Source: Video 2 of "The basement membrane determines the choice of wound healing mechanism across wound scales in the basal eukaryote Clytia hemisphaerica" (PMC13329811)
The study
The authors wound the single layer of large, flat epithelial cells (about 50 µm across) covering the top of the bell of the transparent Clytia medusa, and image living and fixed animals to study how cells respond to wounds of different types and sizes.

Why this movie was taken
It is part of the basic description of micro-wounds, made by gently pressing a live medusa with a coverslip. This opens gaps between neighbouring cells, which stay attached at intervals, and holes passing right through single cells, exposing the basement membrane underneath. In this example the holes within cells contain cell debris. No drug treatment is mentioned. It is a single-panel, label-free DIC (grey relief) movie with no fluorescent marker, one image every 5 s, 80 frames (about 6.5 min if every capture is shown). No clock or scale bar is printed. Frames were aligned by software, so black borders are a processing effect.

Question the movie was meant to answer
What happens over time at the gaps between and within cells, and to the debris, after micro-wounding?

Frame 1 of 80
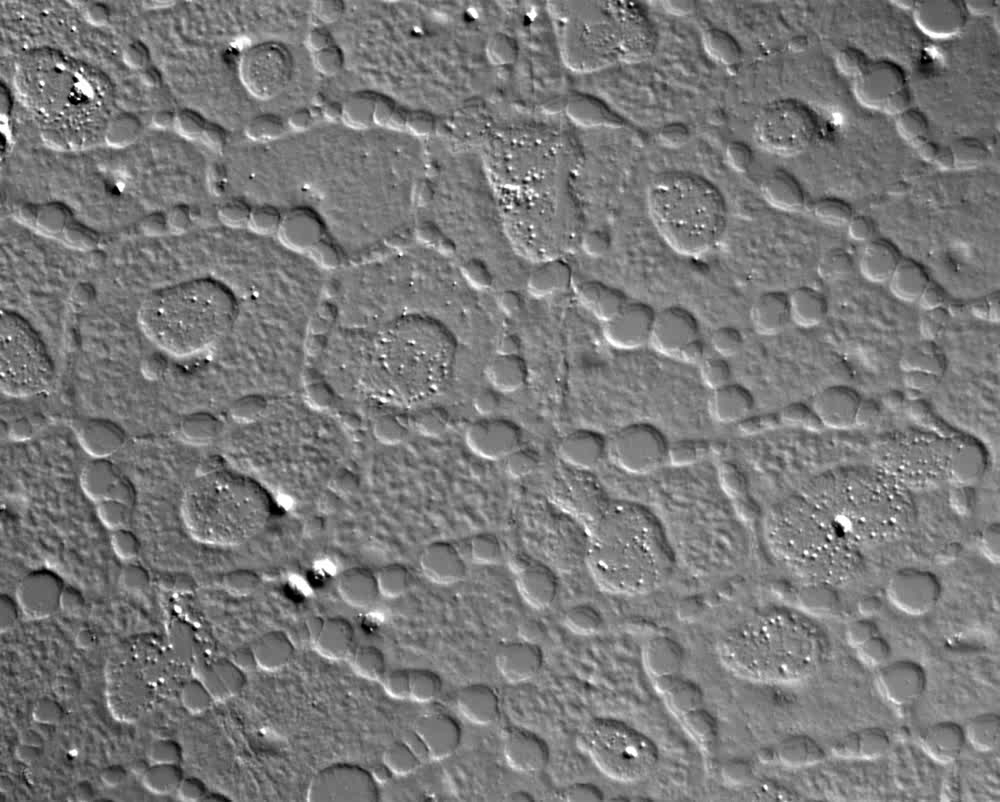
The exumbrella of the Clytia medusa is covered by one layer of large, very flat epithelial cells, lying on a basement membrane over the clear mesoglea. Cell-cell junctions normally make this layer a continuous barrier, and adhesion to the matrix below gives the cells a surface to spread over. In other work, Clytia epithelial cells cover exposed matrix by extending lamellipodia, without needing to divide. Coverslip pressure has now broken the sheet at many small sites, so the movie tests how cells reseal against neighbours, and against themselves, and what becomes of the debris.

The sheet is extensively breached but still held together. Neighbouring cells have parted into rows of smooth, rounded gaps like beads along their borders, with narrow contacts between the gaps where they remain attached. The rounded rims probably reflect edge tension between these surviving attachments. Many cells are also pierced by a larger hole, strewn with granules that are probably spilled cytoplasm and organelle fragments. The border gaps are mostly clean, which fits junctions separating without the cells rupturing, whereas the holes required tearing of the cell body. The pierced cells keep their outlines and textured cytoplasm, suggesting that they have resealed their membrane around the hole. A single frame cannot show whether closure has begun.

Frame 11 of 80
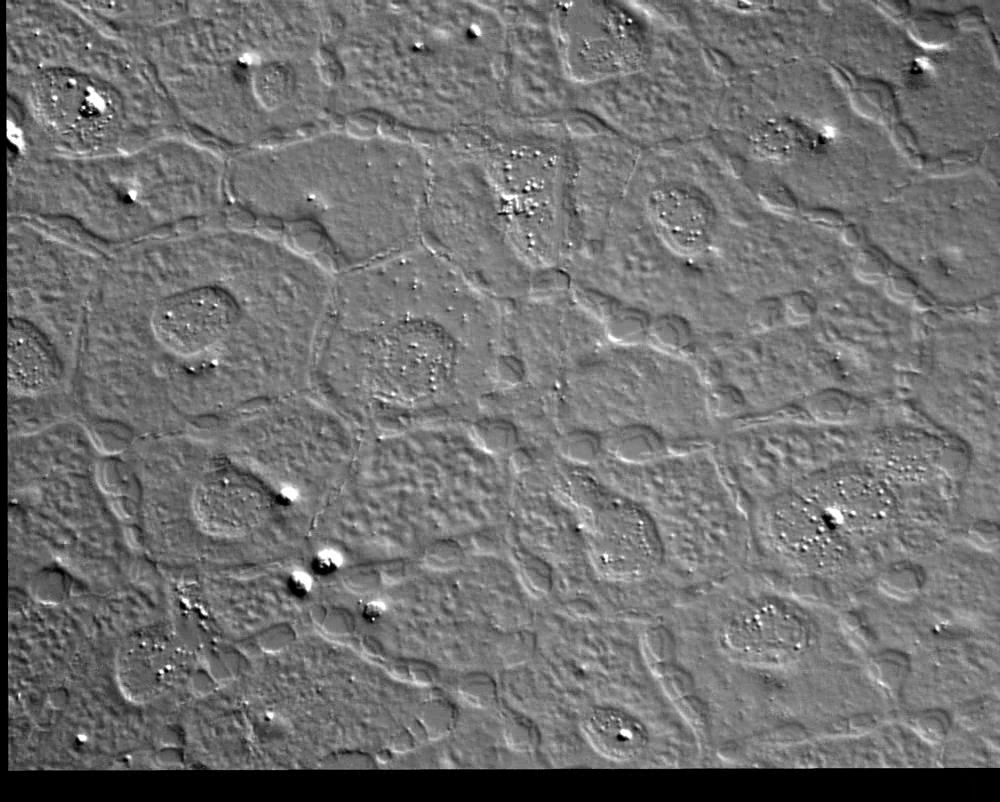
The cells are now resealing their borders by spreading over the exposed basement membrane. Within about 50 s, many of the smallest gaps have closed into thin, continuous cell-cell contacts, and larger ones have narrowed to crescents or small lenses. Several gaps show a faint new margin inside the old rim, as expected if thin lamellipodia advance from the cell edges, probably driven by actin polymerization. The sheet is also shrinking: landmarks on the cells have drawn together, so the same patch covers about 6% less area. That is far too little to erase whole gaps, and neighbours keep their order, so spreading does most of the closing without cell migration. Elastic recoil after the pressure is released, or active contraction of the cells, could cause the shrinkage.

The pierced cells are also closing their holes: several small ones have clearly shrunk, while the largest, debris-filled holes change less. This probably reflects the greater distance to cover, although debris may also slow the advancing edge. Most granules remain where they were, showing no sign yet of bulk clearance. Whether cells crawl over or beneath them, or push them aside, cannot yet be told.

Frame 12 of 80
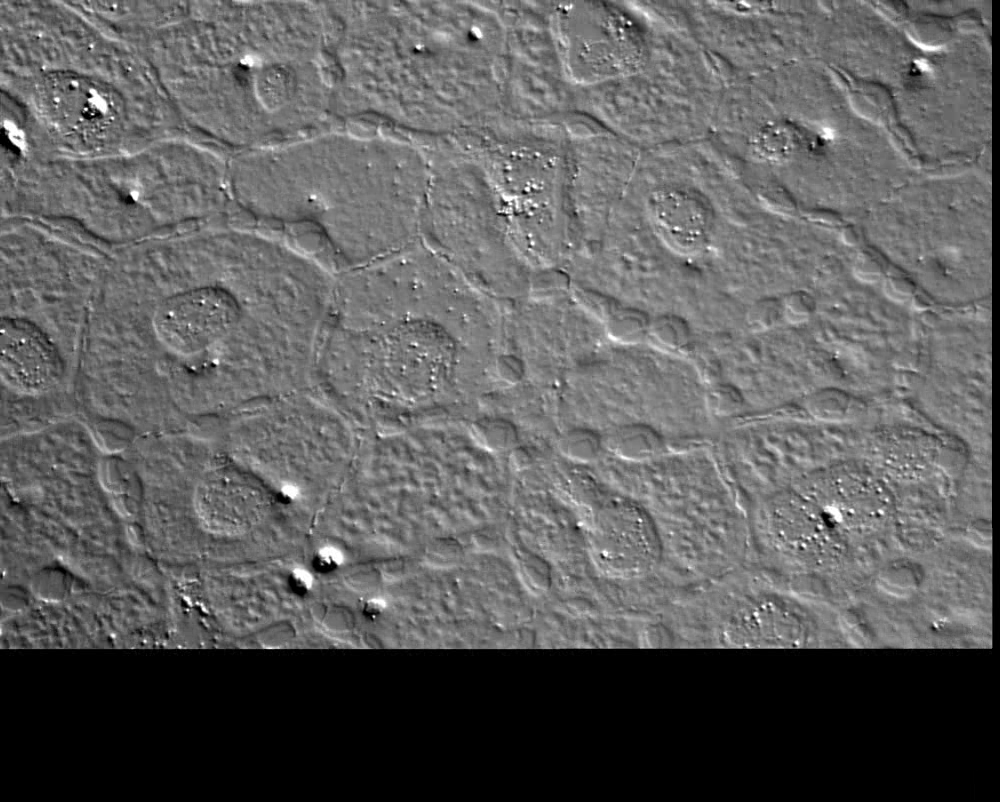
The cells made little resolvable progress over these 5 s, so resealing is a gradual advance over tens of seconds rather than an abrupt snapping shut. Gaps along the borders keep their rounded outer rims, and several still show a second margin inside. That is consistent with thin lamellipodia part-way across the exposed basement membrane, but any further advance is too small to separate from frame-to-frame variation.

The specimen shifted in the field, and the lower cells are missing only because alignment cropped them. Cell outlines, surviving attachments and holes keep their relative positions, so the epithelium moved as one piece with its matrix, without visible tearing or reopening. The cause could be movement of the live medusa or of the stage.

Within the holes, the granules keep nearly the same pattern, including the cluster around the large particle in the biggest wounded cell. Most debris is therefore probably still resting on or stuck to the matrix, with no clearance visible in this interval.

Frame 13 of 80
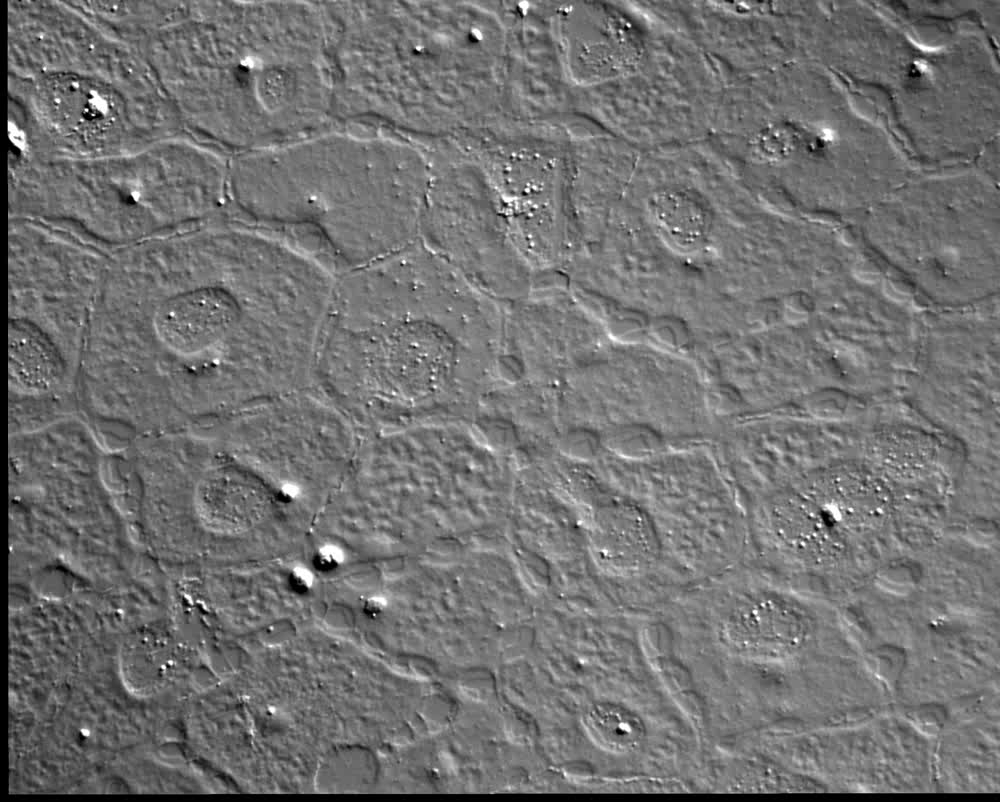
The cells continue resealing, but 5 s is again too short for a clear advance. In several border gaps a thin margin still lies inside the old rim, as expected of lamellipodia part-way across the basement membrane. A few gaps look slightly narrower or fainter, though softer image detail makes this uncertain.

The lower cells are back in view, so the previous displacement was brief. The epithelium came through it with the same outlines, attachments and wounds in the cells visible both times, as a sheet anchored to its matrix should. Whether the medusa or the stage moved remains unknown.

Among the returned cells, some borders are still parted in chains of gaps and some cells still have open, debris-filled holes, while elsewhere narrow slits or continuous contacts remain. Wounds at such different stages suggest that each edge closes locally, probably at a pace set by gap size. The granules keep their arrangement around the large particle, with no visible clearance.

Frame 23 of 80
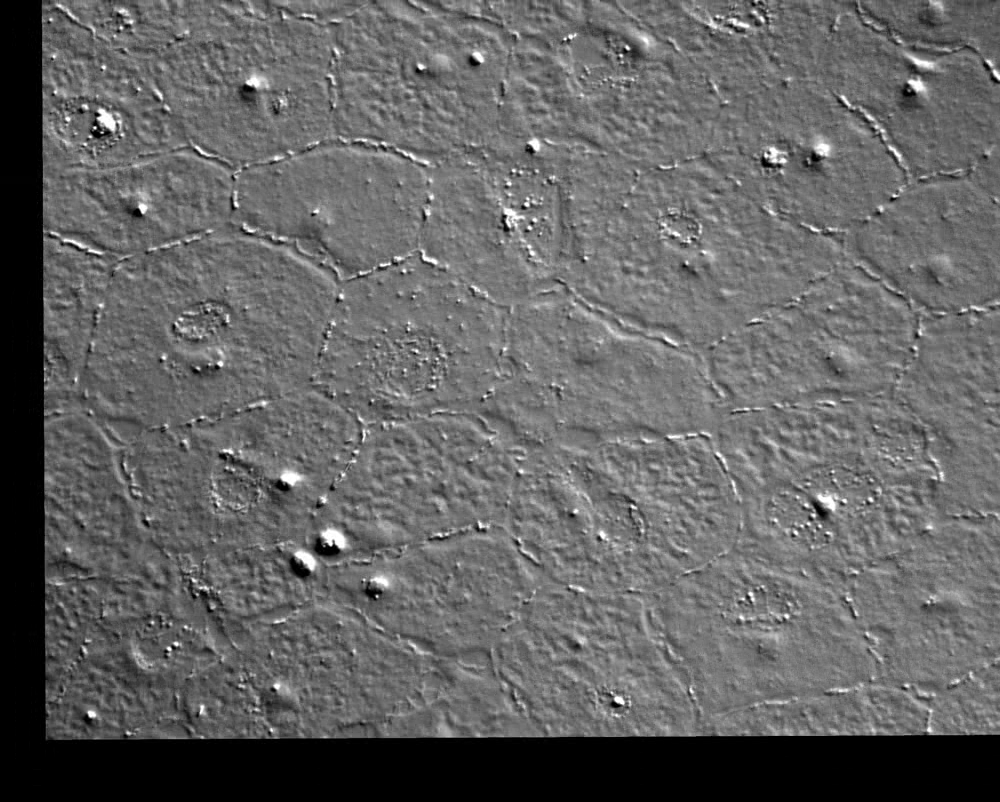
The cells have now closed nearly all the gaps between them. Over about 50 s, even the wide chains of border gaps became continuous contacts, as margins that had advanced inside the old rims met. The sheet kept shrinking while this happened: landmarks on the cells drew together, so the same patch lost roughly a further 9% of its area, more along one axis than the other. Neighbours stay in place, so the main work is still local spreading over the basement membrane, but general recoil or contraction is bringing the edges closer as well. The new contacts stand out as beaded, raised segments, probably where opposing lamellipodia collide and briefly pile up or overlap before junctions mature, although a small focus change may sharpen them.

The pierced cells lag behind but are closing their holes from the whole margin inward. In several, the granules have been drawn together with the shrinking edge: they now line the smaller opening or form a compact clump, where earlier they lay scattered. The earlier idea that most debris was stuck to the matrix therefore fails for these holes; the advancing edge probably sweeps it inward rather than crawling over it. In the largest wounds, including the one with the large particle, granules remain dispersed, so their fate is still open.

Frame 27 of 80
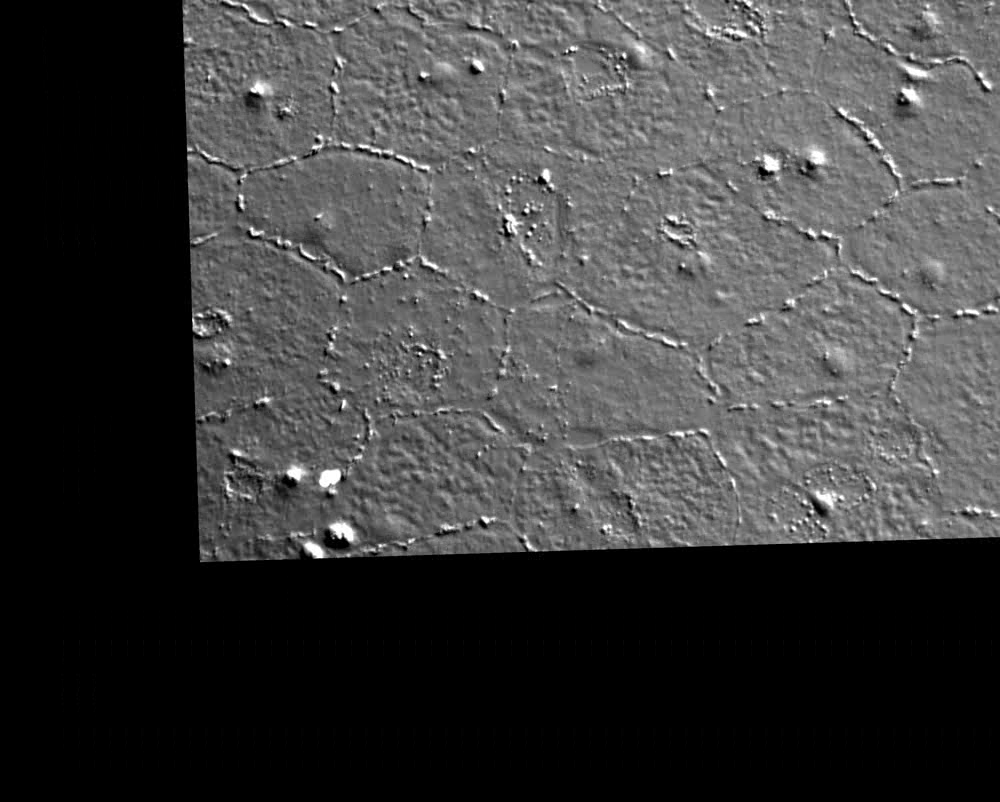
The pierced cells are still closing their holes, and the debris is travelling with the closing edge. Over these 20 s, one small ring of granules collapsed into a narrow, crowded clump, and several mid-sized rings tightened. In the broad, round wound, the scattered granules have gathered into a smaller, off-centre cluster, so its margin probably advances unevenly. Around the large particle, granules increasingly trace the rim of one lobe, although that opening shrinks only slightly. This extends the sweeping seen in smaller holes to wounds where I had called the debris dispersed, and argues against cells simply crawling over it. Lamellipodia probably push the granules inward, but the frames cannot exclude granules sticking to the edge.

The borders between cells stay sealed and beaded, some more sharply defined, though focus may contribute. Where visible, these new contacts show no reopening as the specimen shifts again, so they are at least mechanically continuous. The lower wounds are cropped out at the end.

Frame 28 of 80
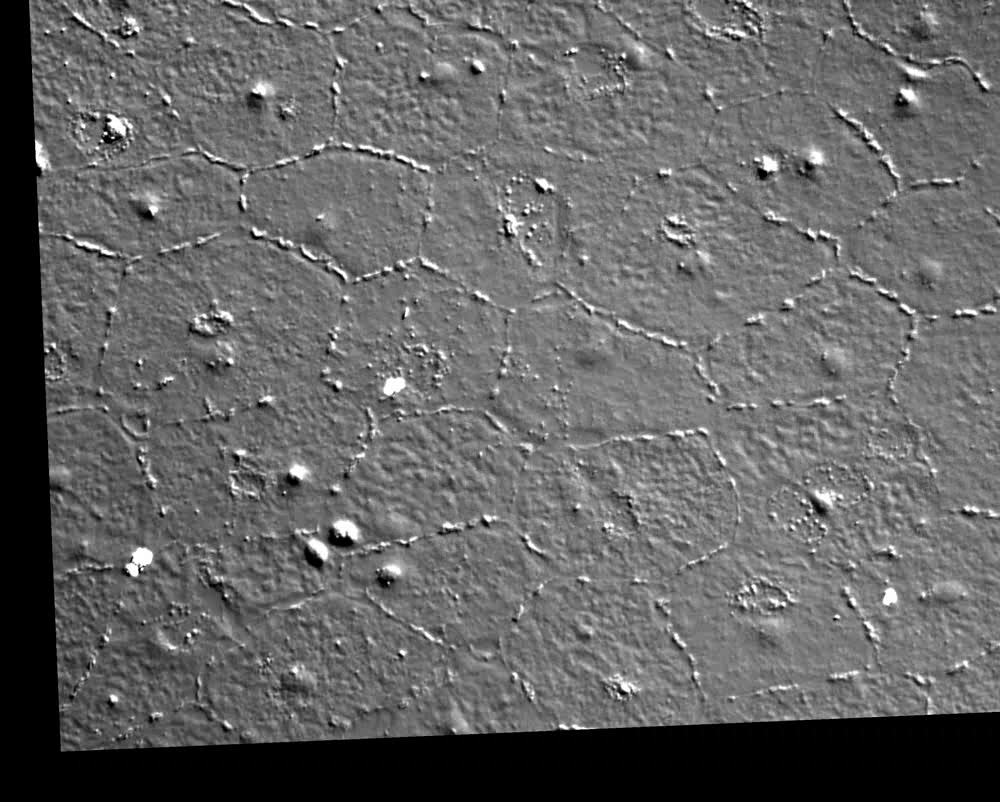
The pierced cells made no clear progress in closing their holes over these 5 s. Granules still trace the same ring in one lobe of the wound by the large particle and remain loosely gathered in the other, consistent with slow sweeping by the edge over tens of seconds.

The returned lower cells show the same repair pattern: their borders are mostly thin, beaded contacts, while one hole persists as an oval ring of granules and another site is a compact clump. Repair is therefore similar across the sheet, and the sealed borders show no tearing after the latest shift. A small loop where borders meet at one side may be a gap still closing.

A very bright body now lies over the broad wound with the off-centre cluster, and a similar one has left its place nearby. This is probably one loose particle carried by fluid above the epithelium, because the cells and wound granules beneath did not move with it. It should not be read as debris expelled by that wound.

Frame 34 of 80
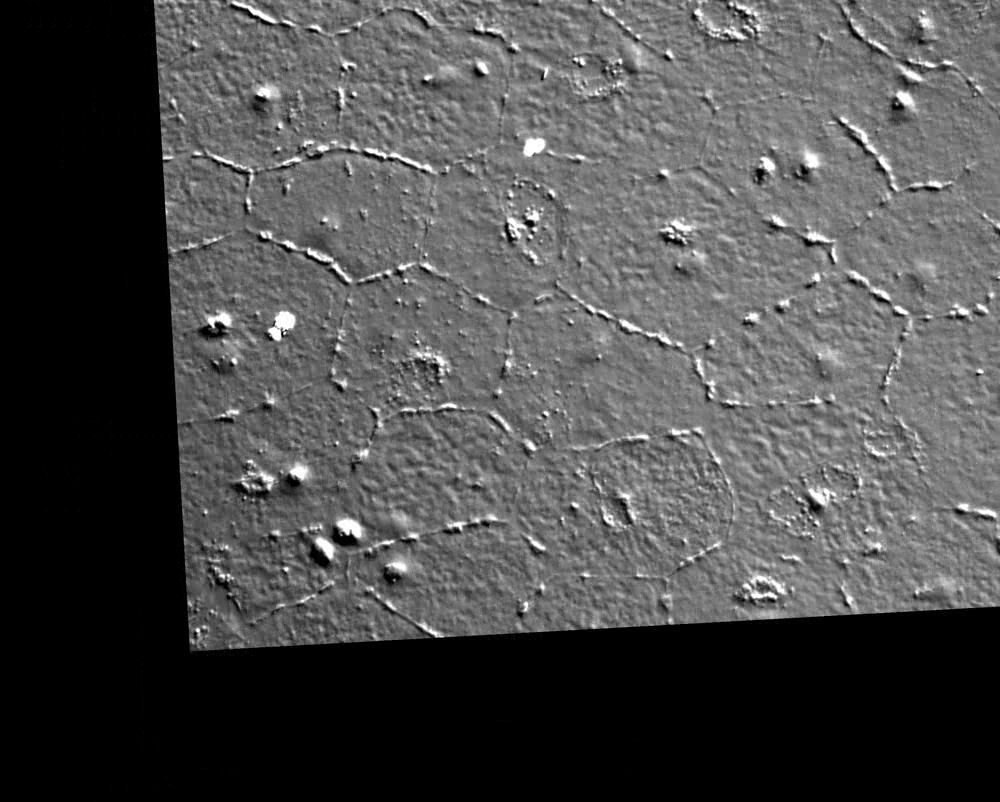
The pierced cells are completing closure of their smaller holes, heaping the debris where the edges converge. Over 30 s, two granule rings collapsed into compact clumps, one now a tall mound in relief. This fits a margin that pushes granules ahead from all sides until they pile up. The opposing edges of the same cell have probably met, but DIC cannot show whether their membranes have fused or whether a pore remains beneath the clump.

Larger holes are at earlier stages of the same process. The oval ring has tightened, and the broad wound's granules have drawn closer together. By the large particle, granules now trace the second lobe as well as the first, so sweeping has begun there with little loss of area.

The visible borders remain sealed. Three very bright bodies drifted the same way across cells and borders without disturbing them, supporting my reading of loose particles carried by fluid, rather than swept debris.

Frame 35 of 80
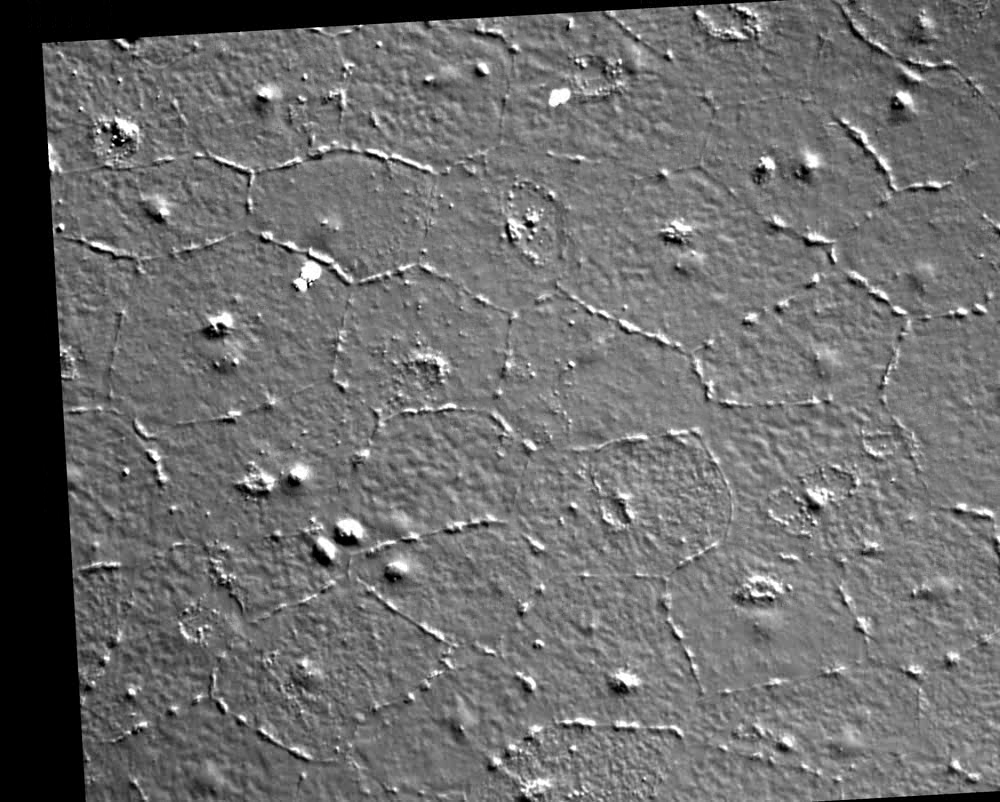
The pierced cells made no resolvable progress over these 5 s, as expected for closure that takes tens of seconds. Granules still outline both lobes beside the large particle, and the oval ring and compact clumps hold their form, so the heaped debris is neither dispersing nor visibly being cleared.

Another brief displacement ended, bringing the lower and outermost cells back into view. Their borders are mostly continuous, beaded contacts with no obvious reopening, while their holes range from a still-open granule ring to a tight clump. Repair therefore remains local and asynchronous, probably reflecting initial hole size.

Two very bright bodies moved across the cells by the same distance and direction, keeping their spacing and orientation. I earlier favoured particles drifting in fluid, but this fits at least as well with particles stuck to the coverslip while the medusa slides beneath. Either way, they are not debris swept by the cells.

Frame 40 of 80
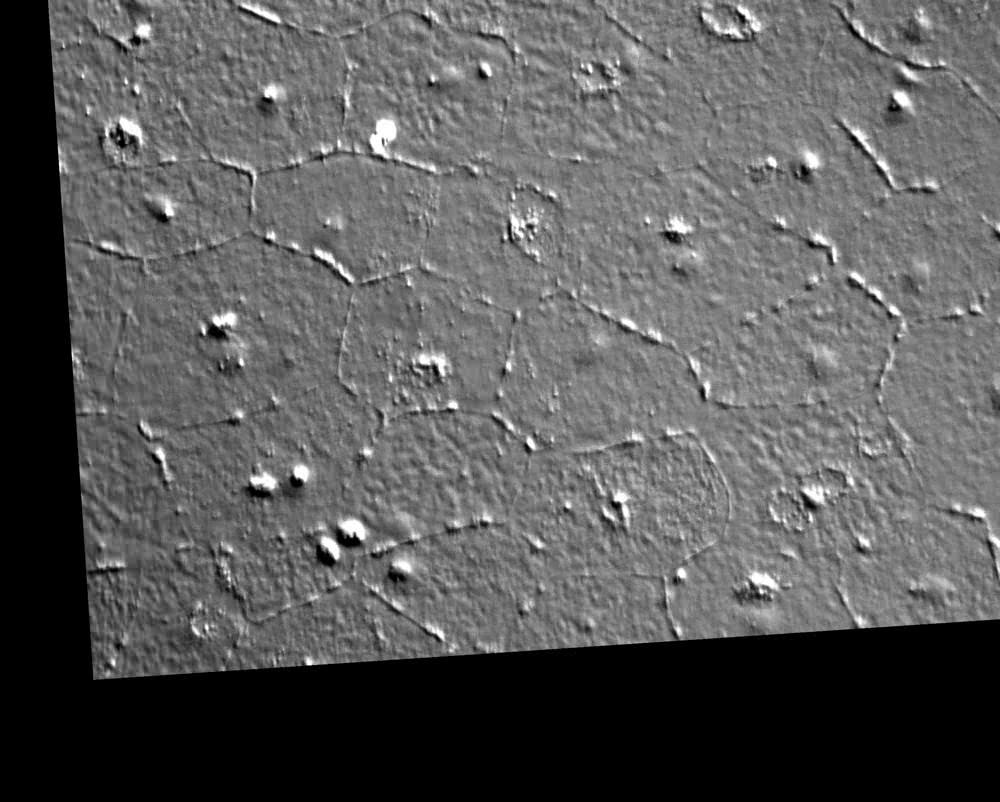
The pierced cells are bringing more of their holes to apparent closure. Over 25 s, the oval granule ring in one cell narrowed to a slit and then became a compact mound. In the neighbouring, coarsely textured cell, the ring has likewise tightened to a narrow clump. Narrowing through a slit suggests that opposing edges of the same cell met along a line, heaping swept debris between them; membrane fusion there remains unproven.

Both lobes beside the large particle remain open and only slightly tighter, so the largest holes still lag. Visible cell borders stay continuous, and some look thinner and less beaded, possibly as piled-up edges flatten, but the latest image is softer, so this is tentative.

A small particle crossed a border with the same stepwise motion as the distant bright bodies. Such shared motion now favours objects stuck to the coverslip over free drift, with the medusa sliding beneath, so this is not debris being expelled.

